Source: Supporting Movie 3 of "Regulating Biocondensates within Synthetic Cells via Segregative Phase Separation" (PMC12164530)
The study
The authors make cell-sized lipid vesicles (liposomes) on a microfluidic chip, load them with two polymer systems, and change the outside solution to test how the systems and the membrane affect one another. One pair is polyethylene glycol (PEG) and dextran, which can separate from each other; the other is poly-L-lysine (PLL) and ATP, which can condense together. No living cells are involved.

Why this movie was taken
A liposome loaded with all four components, in a weak acidic buffer (about pH 4 to 4.5), is exposed to an equal volume of hypertonic (500 mM sucrose), high-pH feeding solution; the final pH is about 6.3. The membrane is DOPC with 0.1% rhodamine-labelled lipid (red). Cyan is Alexa Fluor 647 dextran and green is FITC-PLL; PEG and ATP carry no label. Single merged panel, wide-field fluorescence. The printed clock runs from 00:00 to 08:00 min:sec, about 2 s per frame; the delay between feeding and 00:00 is not stated. Scale bar 5 µm.

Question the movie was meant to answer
How do the liposome's size and shape, and the distribution of dextran, PLL and membrane lipid, behave over time after the solution change?

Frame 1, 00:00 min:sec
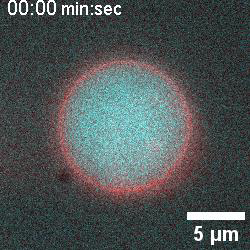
The liposome is a synthetic cell: a DOPC bilayer enclosing PEG, dextran, PLL and ATP. Water crosses this membrane readily, while sucrose and the polymers essentially do not, so hypertonic feeding should draw water out, concentrate the contents and push PEG and dextran toward demixing. The lost volume would also leave spare membrane, available for folds, buds or tubes. The pH rise is a second trigger. PLL is strongly positive throughout this range, but ATP carries less negative charge in acid; as protons leave the lumen, probably helped by the weak acid crossing in its neutral form, ATP should gain charge and bind PLL into coacervates. The experiment asks how these two transitions and the membrane influence one another.

At this point the liposome is a nearly round sphere about 11 µm across, with no visible buds or folds. Dextran fills the lumen without a resolved phase boundary; its brighter centre fits the longer light path through a sphere in wide-field. No PLL condensate stands out, although FITC is dim in acid, so dispersed PLL could be present but hardly visible. The rhodamine-lipid rim is continuous and somewhat stronger along one side, perhaps from extra lipid or focus. Because feeding preceded the clock by an unknown time, some water may already have left.

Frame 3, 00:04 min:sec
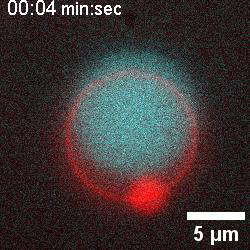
The liposome is abruptly displaced between 00:02 and 00:04, probably by flow as the solution around it is exchanged. Its dextran signal keeps its disc shape and size but is shifted as a whole relative to the membrane, overhanging one side and leaving a crescent on the other. Sequentially recorded channels of a moving liposome would give exactly this, so the crescent is not evidence of a PEG-rich phase, nor the overhang of leakage.

Dextran and PLL signal outside the liposome drops at the same time, which could mean that unencapsulated polymer is being diluted, so the feeding solution may be reaching this liposome only now; a display rescaling could also explain it.

A lipid-rich body about 3.5 µm wide now sits at the membrane. Because the liposome is still about 11 µm across, shrinkage has not freed enough membrane to build it. It is more likely a pre-existing lipid aggregate or attached pocket that rotated or drifted into view. No PLL condensate is visible.

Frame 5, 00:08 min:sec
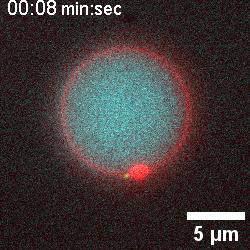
The liposome has settled after being pushed by flow, and it still shows no clear osmotic shrinkage: it remains round and about 11 µm across. Dextran again fills the lumen inside the rhodamine-lipid rim with no phase boundary, which supports reading the earlier crescent as motion between channels rather than PEG-dextran demixing or leakage.

The lipid-rich body stays at the membrane but looks smaller and sharper, about 2 µm wide instead of 3.5. It has probably come into focus or rotated, so the earlier width was likely inflated by blur.

PLL now shows its first distinct spot, under a micrometre across, overlapping the lipid body at 00:06 and beside it, fainter, at 00:08. This could be an early PLL-ATP coacervate forming as pH rises, or an existing PLL deposit on the lipid that became visible as FITC brightened or focus changed. Its position at the rim does not tell us whether it is inside or outside. The shift may be movement, rotation or residual channel lag.

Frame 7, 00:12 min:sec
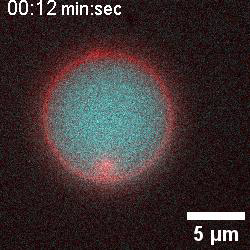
The liposome drifts and probably rotates, with no sign yet that osmosis or pH has reorganised its contents. It remains round and about 11 µm across, so any water loss is still too small to resolve, and dextran still fills the lumen without a phase boundary.

The lipid-rich body stays bright at the rim at 00:10, then by 00:12 turns dim and diffuse and overlaps the lumen's edge. Lipid is unlikely to dissolve or spread into the bilayer in 2 s. The body has more likely rolled onto the upper or lower surface, out of focus; wide-field projection cannot show whether it entered the lumen. The stronger rhodamine arc also moves to another part of the rim, which fits rotation or tilt rather than a fixed lipid domain.

The PLL spot is already gone at 00:10. This weakens the idea of a growing PLL-ATP coacervate, though a small condensate or deposit could have left focus or detached.

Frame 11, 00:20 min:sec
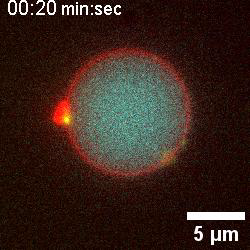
The feeding solution is probably sweeping past this liposome now. Between 00:16 and 00:20 the liposome is pushed again, the dextran signal left outside falls almost to nothing, and diffuse PLL signal jumps in both lumen and surroundings within one 2 s frame. FITC brightens around its pKa of about 6.4 (PMC3220666), so rising pH explains the jump even while unencapsulated polymer is washed away; display rescaling could contribute.

PLL also appears as discrete spots at the membrane, probably PLL-ATP condensates. At 00:18 one lies beside the lipid body and another elsewhere on the rim; by 00:20 a brighter one overlaps the body's lumen-facing side and two faint ones mark the opposite rim. Whether they lie inside or outside is not resolved.

The liposome begins to shrink, as expected in hypertonic solution: its rim narrows from about 11.1 to 10.6 µm and the dextran disc from 9.8 to 9.3 µm. The rim sharpens too, so focus may account for part. The lipid body crosses the projected lumen, then reappears protruding beyond the rim, as rotation would carry an attached structure. Dextran stays undivided, and its 00:18 offset is motion between channels.

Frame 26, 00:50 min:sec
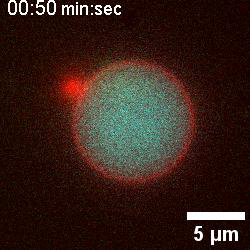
The liposome continues a small, smooth contraction, probably osmotic water loss. Its diameter falls from about 10.6 µm at 00:20 to 10.2-10.4 µm by 00:40, and the dextran disc narrows from 9.3 to about 9.0 µm while the rim stays equally sharp. It remains round, so little membrane has been visibly freed. Dextran fills the lumen without a boundary, so PEG and dextran have not visibly demixed.

PLL remains in submicrometre spots at the membrane rather than merging into a larger droplet. One sits sharply where the lipid body meets the rim at 00:24 and 00:30, fades by 00:36 and is gone by 00:40. Spots elsewhere on the rim come and go, leaving only faint haze at 00:50. Rotation out of focus explains this best, because the lipid body also blurs by 00:44; dissolution is possible but unsupported. One spot may slide along the rim while the body barely moves, hinting at mobile particles, though different spots entering focus would look alike.

The lipid body then reappears about 30° farther around, still attached, consistent with continued rotation.

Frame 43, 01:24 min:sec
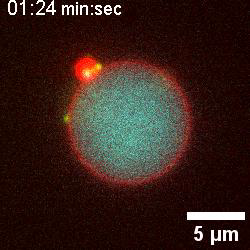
PLL remains in several small, separate particles that appear to move over the fluid membrane, probably PLL-ATP condensates. The lipid body rotates only about 30° around the rim between 00:56 and 01:24, while PLL spots appear on one side of it, then the other, then over it. By 01:12 faint spots sit on opposite rims, and at 01:24 two lie on or beside the body with another farther along. Rigid rotation alone, which I favoured earlier, therefore no longer explains them well, although different particles entering focus could mimic movement.

Some spots centre slightly outside the rhodamine-lipid rim, at 00:56, 01:18 and 01:24. That hints at attachment to the outer face, perhaps by condensates of unencapsulated PLL and ATP, but channel lag and blur prevent a firm assignment.

The early contraction has nearly stopped: the liposome stays round at about 10.4 µm, and dextran still fills it without a boundary, so PEG-dextran demixing is not resolved. The lipid body stays attached and measures about 2.2-2.3 µm, slightly more than at 00:30.

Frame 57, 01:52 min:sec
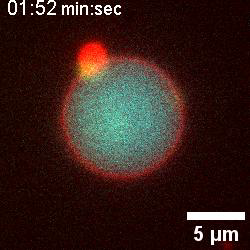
PLL particles gather where the lipid body meets the liposome, probably PLL-ATP condensates wetting or caught at this membrane junction, but they do not clearly fuse. By 01:28 a bright spot sits at the junction with a weaker one beside it on the body, and this pair travels together through 01:42. At 01:48 one compact spot dominates and by 01:52 only a diffuse patch remains, so overlap and defocus explain the loss of separation better than coalescence. The rim spot seen at 01:24 also blurs, then disappears by 01:34.

The brighter particle carries some dextran signal, slightly offset at 01:28 as expected from motion between channels. It may therefore be a condensate that recruits dextran, or a tiny vesicle holding both polymers; whether it lies inside or outside remains unresolved.

The lipid body shifts only about 10–15° around the rim. It widens from about 2.3 to 2.7 µm by 01:36 with edges as sharp as before, so blur does not explain the change; it may be gaining lipid or turning a broader face. The later rise to about 3 µm is softer-edged. The liposome stays round at about 10.2-10.3 µm, with luminal dextran undivided.

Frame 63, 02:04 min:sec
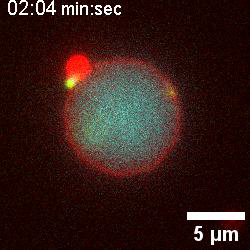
The PLL particle at the lipid body's junction comes back as a compact spot, so its blur at 01:52 was defocus, not dissolution. It sharpens from 01:54 and overlaps the body through 02:00. By 02:02 it sits beside the body, and at 02:04 it protrudes beyond the rhodamine rim at the contact line. This favours a PLL-ATP condensate held on the outer face, although a small bud or attached vesicle could look the same. Dextran signal accompanies it again, offset outward at 02:02, probably by channel lag.

The body moves about 15° around the rim. A fainter PLL spot on the far side shifts the same way but less, as expected from rotation plus some sliding.

The hazy PLL-rich patch over the lumen also moves off-centre by 02:04; it is probably an out-of-focus particle or cluster above or below rather than luminal demixing.

The liposome appears to narrow from about 10.3 to 9.8 µm, mostly in the last 2 s. The body narrows too, so a focus change is likelier than sudden osmotic shrinkage. Luminal dextran remains undivided.

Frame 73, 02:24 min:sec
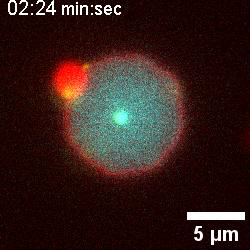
The synthetic cell now shows a compact body rich in both dextran and PLL, probably a PLL-ATP coacervate taking up dextran. It is a faint central glow at 02:18, a distinct spot at 02:20 and bright, about 1.4 µm wide, by 02:24. Its onset is not timed, because the liposome drifts well out of focus around 02:08 and the droplet emerges as the rim sharpens again. It carries far more dextran than the rim's PLL particles, suggesting another composition and perhaps an origin among encapsulated polymers. Projection cannot exclude a position on the upper or lower membrane, and a small dextran-rich phase that recruits PLL remains possible.

Dispersed PLL in the lumen has fallen by nearly half since about 01:30, while compact PLL spots stay bright. That fits condensation drawing PLL out of solution, although bleaching and defocus could add to the loss.

The rim narrows to about 9 µm with the blur and recovers to about 10.1 µm, so the dip is not shrinkage. The contour looks faintly angular from 02:18, possibly slack membrane. The lipid body and its PLL particle move about 10–15° around the rim.

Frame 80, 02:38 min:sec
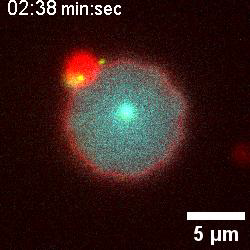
The dextran- and PLL-rich body persists, so it is a stable compartment rather than a passing overlap, still best read as a PLL-ATP coacervate. Dextran is now starting to collect around it: the halo about 0.6-0.9 µm from its centre brightens relative to the lumen while the core keeps its contrast. Defocus would weaken the core, so the halo is better explained by dextran-rich material gathering at the droplet.

The body moves less than about 1 µm relative to the liposome over 14 s. A micrometre droplet free in watery solution would usually wander farther, so it probably rests on or adheres to the upper or lower membrane, which also projects near the centre; a viscous lumen is an alternative. Its polymer signals separate at 02:34 but coincide by 02:36, as motion between channels would produce, not internal demixing.

PLL particles now flank the lipid body, one clearly outside the rim at 02:32 and 02:38, which favours outer-face attachment. The body rotates about 15° around the rim.

The liposome stays about 10 µm across, but its contour becomes scalloped, with a few shallow outward lobes, as expected once water loss has freed membrane.

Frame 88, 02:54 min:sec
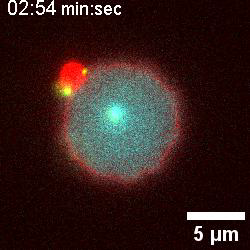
The liposome membrane is slack enough to ripple, as expected after modest water loss leaves excess area. Its contour is visibly wavy, with a notch toward the upper rim at 02:46 and scallops along the opposite side by 02:54. Dextran fills the outward lobes, and at two or three of them it is slightly brighter than at neighbouring rim. This could be an early dextran-rich phase wetting the membrane and bending it outward, but in projection a lobe also holds more lumen, so the excess is not yet convincing. Diameter is about 9.9-10 µm, without clear further shrinkage, and no complete bud or tube forms.

The dextran- and PLL-rich droplet keeps its bright core, while the dextran halo around it holds or broadens slightly; together they shift about 0.6 µm within the liposome. The two polymer signals separate in different directions at 02:46 and 02:48, then largely overlap again, supporting channel lag over internal demixing.

The lipid body turns only about 5°. Two PLL particles keep flanking it near the contact line, suggesting they are caught there rather than freely sliding. The rest of the lumen looks undivided.

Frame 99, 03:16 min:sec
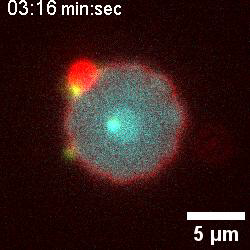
A larger dextran-rich region is now growing around the compact droplet, as water loss would produce by pushing PEG and dextran past demixing. The halo strengthens steadily to 03:06, reaching about 2.4 µm across with the core; by 03:12 it lies mainly to one side, and at 03:16 the PLL-containing core sits at the edge of a dextran-rich haze about 3 µm wide. The likeliest reading is a PLL-ATP coacervate held at the border of a dextran-rich phase, though a second, out-of-focus droplet could look similar.

The membrane shows the same trend: shallow outward lobes now recur around the rim, and by 03:16 several carry extra dextran, so small dextran-rich domains may be wetting and bending the bilayer rather than the lobes being slack folds alone. The liposome is still about 10 µm across.

My suggestion that both flanking PLL particles are caught at the contact line was too strong. The brighter one stays, but the smaller moves along the rim from about 1 to 3 µm from the lipid body's centre by 03:12, then blurs. Another particle appears just outside the distant rim at 03:12, supporting outer-face attachment. The lipid body swings about 15° around the rim and back.

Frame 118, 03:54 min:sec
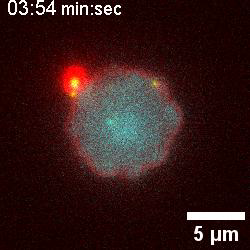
The liposome now has a flower-like outline: several outward lobes 1-2 µm wide, separated by notches, with dextran-brightened patches in many of them. This is best explained by dextran-rich domains partly wetting the slack bilayer and bulging it outward. In other liposomes of this study, confocal slices show each such petal filled by dextran-rich phase; here wide-field blur leaves the individual boundaries unproven. The focal plane jumps between 03:42 and 03:44, narrowing the apparent rim from about 9.9 to 9.1 µm, so the sudden deepening of the lobes is partly a better view.

Before that jump the dextran-rich region persists for about 25 s while the PLL-containing droplet moves along its edge, as a coacervate confined to a dextran-rich domain would. After it, both dim together, as defocus predicts; by 03:54 the droplet is small and faint, so its fate is unclear.

Dispersed luminal PLL has dropped to a small fraction of its level near 01:30 while compact spots remain bright, supporting condensation, with some bleaching possible. Two PLL particles now sit on or beside the lipid body, and another appears on the far rim. A small lipid particle visits the rim only briefly.

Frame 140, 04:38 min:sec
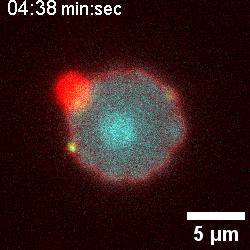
Dextran keeps a distinct domain of its own, supporting PEG-dextran demixing. The haze almost blends into the lumen by 04:24, then at 04:30 reappears as a brighter, rounded region about 2.8 µm across that persists at 04:38. The focal plane jumps back at 04:30: the dextran image changes first and the lipid rim one frame later. The return is therefore refocusing on an existing domain, not new demixing.

The PLL-containing droplet fades by about 04:18 and does not come back when the dextran domain does. It has probably left this domain or dispersed, though a position outside the focal plane remains possible.

Around the rim, about six lobes persist, and many hold a small dextran-brightened patch, so the demixed phase is probably divided into one large and several small domains that bend the membrane outward.

PLL particles remain mobile: two sit at opposite sides of the lipid body's contact by 04:30, then blur, while another appears on the rim about 5 µm away. The body appears 2.6 µm wide and soft-edged before the jump but 3.4 µm wide and sharper after it, so the larger value is nearer its true size. The liposome is about 9.7 µm across.

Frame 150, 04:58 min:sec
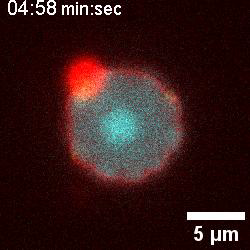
The central dextran-rich domain is a stable compartment: it stays rounded, about 2.8 µm across and 1.8-1.9 times as bright as the lumen, within about 0.5 µm of the same place for 20 s and with no PLL core. That supports PEG-dextran demixing, with dextran-rich material in a PEG-richer, still dextran-containing lumen. It does not grow measurably. Staying so still suggests that it rests on or wets the upper or lower membrane and is seen face-on, rather than floating free.

The rim carries about six outward lobes, and dextran at the same depth below the membrane is about 10% brighter in lobes than in notches. Small dextran-rich domains therefore probably fill several lobes, bulging the membrane into shallow petals; thicker membrane lobes alone would not brighten this way.

PLL particles and the lipid body move independently, as expected on a fluid membrane. The body travels about 15–20° around the rim, while the particle across from it barely moves and the one below slides away. By 04:48 two PLL spots lie close together there without clear fusion, and they have nearly vanished by 04:58, probably through defocus. One side flattens beside the lipid body, and diameter stays near 9.7 µm.

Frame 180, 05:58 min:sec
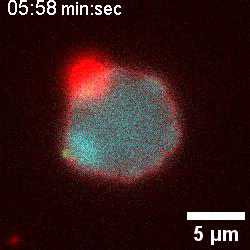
The large dextran domain is carried from near the centre to the rim, probably because it is bound to the membrane and the liposome rolls. It drifts outward slowly from about 05:20 to 05:50, then moves nearly 2 µm in the single 2 s step to 05:52 and stays at the inner membrane through 05:58. In that step its outline changes from round, 2.8 by 2.6 µm, to elongated along the rim, 2.8 by 1.8 µm, while its contrast hardly changes. A flattened domain wetting the upper or lower membrane would do exactly this when turned from face-on to side view, and the nearly stationary lipid body could mark the roll axis. A free droplet drifting over and then spreading is possible but would have to flatten within 2 s.

Several other lobes also hold dextran-brightened patches, clearest beside the upper and opposite rim, so small domains are wetting the membrane too. The contour between them stays notched.

No PLL core appears in the large domain. A PLL particle lies about 0.8 µm outside the rim at 05:28, and one meets the rim beside the domain at 05:58, favouring outer-face attachment. Another on the far rim fades and returns with focus. Diameter is about 9.5 µm.

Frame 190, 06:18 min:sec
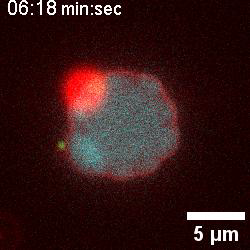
The large dextran domain stays against the inner membrane throughout these 20 s, about 2.8 µm along the rim and 1.8 µm deep, without spreading farther. The membrane bulges outward over it by a few tenths of a micrometre between two notches, so the demixed phase is probably partly wetting the bilayer and shaping it into a shallow petal rather than merely resting there. Smaller dextran-brightened patches persist in other lobes. The dimmer signal at 06:18 follows a focus jump at 06:16, which dims the lumen too, so it is not remixing.

A PLL particle beside the domain does not share its position: PLL spots appear below it at 06:02, split or pair along the rim by 06:12, and by 06:14 one lies higher and clearly outside. Outer-face condensates moving independently of the internal phase explain this best. Another PLL spot on the far rim is visible from 06:04 to 06:14, then lost.

The lipid body stays put until 06:14, then moves about 10° toward the domain by 06:18. The outline narrows from about 9.5 to 9.2 µm as focus changes, so further shrinkage is unproven.

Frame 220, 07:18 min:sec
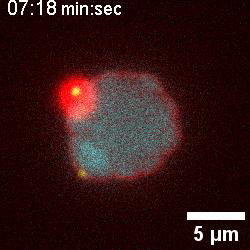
The demixed dextran domain is lastingly held at the inner membrane: it stays beside the same stretch of rim throughout this minute, about 2.8 µm long and 1.8 µm deep. The membrane over it stays bowed outward by about 0.2-0.3 µm between two persistent notches, so partial wetting has made a shallow petal, but it neither deepens nor closes into a bud. Other lobes also keep their places, with small dextran patches in several, including one between the domain and the lipid body. They are therefore lasting domains rather than passing membrane undulations.

The outer PLL particle slides around the rim beside this domain by 06:28, blurs into a hazy PLL signal over it from 06:38 to 07:08, then appears compact at the rim by 07:18. It probably passed above or below focus, although transient PLL uptake by the dextran phase, with a different particle appearing later, could look similar.

A second PLL particle sharpens over the lipid body, moves to its junction with the liposome by 06:58, and returns over the body by 07:18, so the junction does not hold it permanently.

The liposome stays about 9.1-9.2 µm across without resolved further shrinkage.

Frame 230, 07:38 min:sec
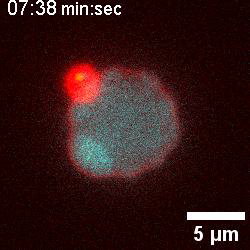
The outer PLL particle repeats its passage across the dextran domain, so its earlier hazy phase now looks more like defocus than uptake into the dextran phase. It is compact at the rim through 07:24, lies faintly over the domain by 07:28, and leaves only a weak, spread-out PLL signal there through 07:38. It has probably slid over or under the liposome along the membrane, though a little PLL partitioning into the dextran phase cannot be excluded.

The lipid body moves about 10-15° around the rim away from the domain, which barely moves. The two therefore do not rotate as one rigid unit, as expected if the fluid membrane lets the body slide while the dextran domain stays held. The PLL particle over the body shifts toward its outer edge, then partly back and dimmer by 07:38.

The rim still bows outward around the domain between the same two notches, no more deeply than before. Similar, smaller dextran-bearing lobes elsewhere suggest that the demixed phase shapes the membrane at several sites and then stalls, perhaps because interfacial tension is too weak to close the necks. Size stays near 9.0–9.2 µm.

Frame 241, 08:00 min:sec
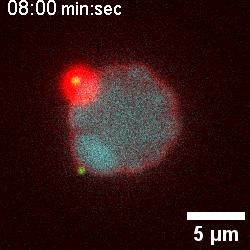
The demixed dextran domain stays held at the inner membrane as a smooth ellipse about 2.9 µm long and 1.8 µm deep at half its contrast, with its long axis along the nearby rim. It has these dimensions, and about 1.6 times the lumen's brightness, as it did earlier at the rim, so it has reached a steady shape. Interfacial tension would round up a free droplet, so this lasting elongation supports partial wetting, and the membrane remains bowed out over it between two notches. Small dextran patches in other lobes also persist.

The weak PLL signal over the domain moves to its rim-facing edge by 07:42, then becomes compact spots at or outside the membrane by 07:46-07:48. After dimming and disappearing, a spot is sharply outside at 08:00, while the domain retains no evident PLL. This favours an outer-face PLL particle over PLL uptake, although its identity is not continuous. Another PLL particle jitters over the nearly stationary lipid body without leaving it.

The liposome ends flower-like and about 9-9.4 µm across versus 11 µm initially, consistent with net water loss, with shallow dextran-filled petals but no completed bud.

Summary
The liposome is a closed bilayer that passes water but retains polymers. Hypertonic feeding should withdraw water, concentrating PEG and dextran while slackening the membrane; rising pH should charge ATP and favour PLL-ATP condensation.

The liposome began round, about 11 µm across, with dextran undivided. Flow displaced it by 00:04, when a lipid-rich body appeared at the membrane, and again at 00:18, when outside dextran fell away and PLL signal jumped. It narrowed to about 10.4 µm within the first minute. PLL spots appeared from 00:06 and later moved around the rim, some outside it, while dispersed luminal PLL faded from about 01:40. A compact body containing dextran and PLL became visible at 02:18-02:24, as focus recovered. Dextran gathered around it from about 02:38, forming a domain about 2.8 µm wide by 04:30, without a resolved PLL core. From about 02:46 the rim grew shallow lobes, and dextran patches filled several of them, giving a flower-like outline. The large domain swung to the rim at 05:52, changing from round to elongated, and stayed there. The liposome ended about 9-9.4 µm wide, without a completed bud.

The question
The movie answers this partly. Size fell early (11.1 to 10.4 µm, 00:16-01:00) and then slowly; focus jumps at 03:44, 04:30 and 06:16 mimic further steps, so volume is uncertain. Shape changed from round to lobed (00:00, 02:54, 04:58, 08:00). Dextran changed from undivided to one large domain and several small rim patches, the clearest evidence of PEG-dextran demixing; dextran also remained throughout the lumen. The lobes are probably dextran-rich petals wetting the membrane: dextran was about 10% brighter in lobes than in notches at equal depth by 04:48, and confocal slices of other liposomes in this study show dextran-filled petals. PLL moved from dispersed to compact particles, mostly at or outside the membrane. Its shared droplet with dextran (02:24-03:46) was later lost, so luminal PLL-ATP condensation is probable but unproven; bleaching may contribute to the fading. Membrane lipid formed a continuous rim plus an attached lipid-rich body. PEG and ATP are unlabelled and feeding time is unknown, so triggers cannot be separated.

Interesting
The PLL-dextran droplet preceded the visible dextran domain and rode along its edge at 03:16-03:38. A coacervate may have nucleated or attached to the dextran phase. When the domain came back into focus at 04:30 the droplet did not, so it probably left or dispersed. Confidence is low. Confocal stacks and liposomes lacking ATP or PEG would test this.

The large domain crossed nearly 2 µm in 2 s while turning from round to elongated. Rolling of the liposome with an already membrane-bound domain is moderately likely, so it was probably wetting the membrane while it looked central. In PEG-dextran vesicles, moving away from the critical point brings partial wetting, and further deflation makes the dextran phase bud out (PMC6465328). Here the petals stayed shallow for two minutes, perhaps because interfacial tension was too low or too little membrane was free. Contact angles in confocal sections across graded sucrose would test this.

The lipid body grew from about 2 µm (00:36) to 3 µm (02:36) and 3.3-3.4 µm (04:36, 08:00) with comparably sharp edges, so defocus alone does not explain it. It may absorb membrane freed by shrinkage, or be a solvent-lipid pocket; in octanol-assisted assembly such pockets hold excess lipid and normally split off within minutes (PMC4735860). The assembly method is not stated here, and rotation or display saturation could also enlarge it. Confidence is low. Unsaturated volumetric rhodamine imaging with an isotonic control would test lipid gain.

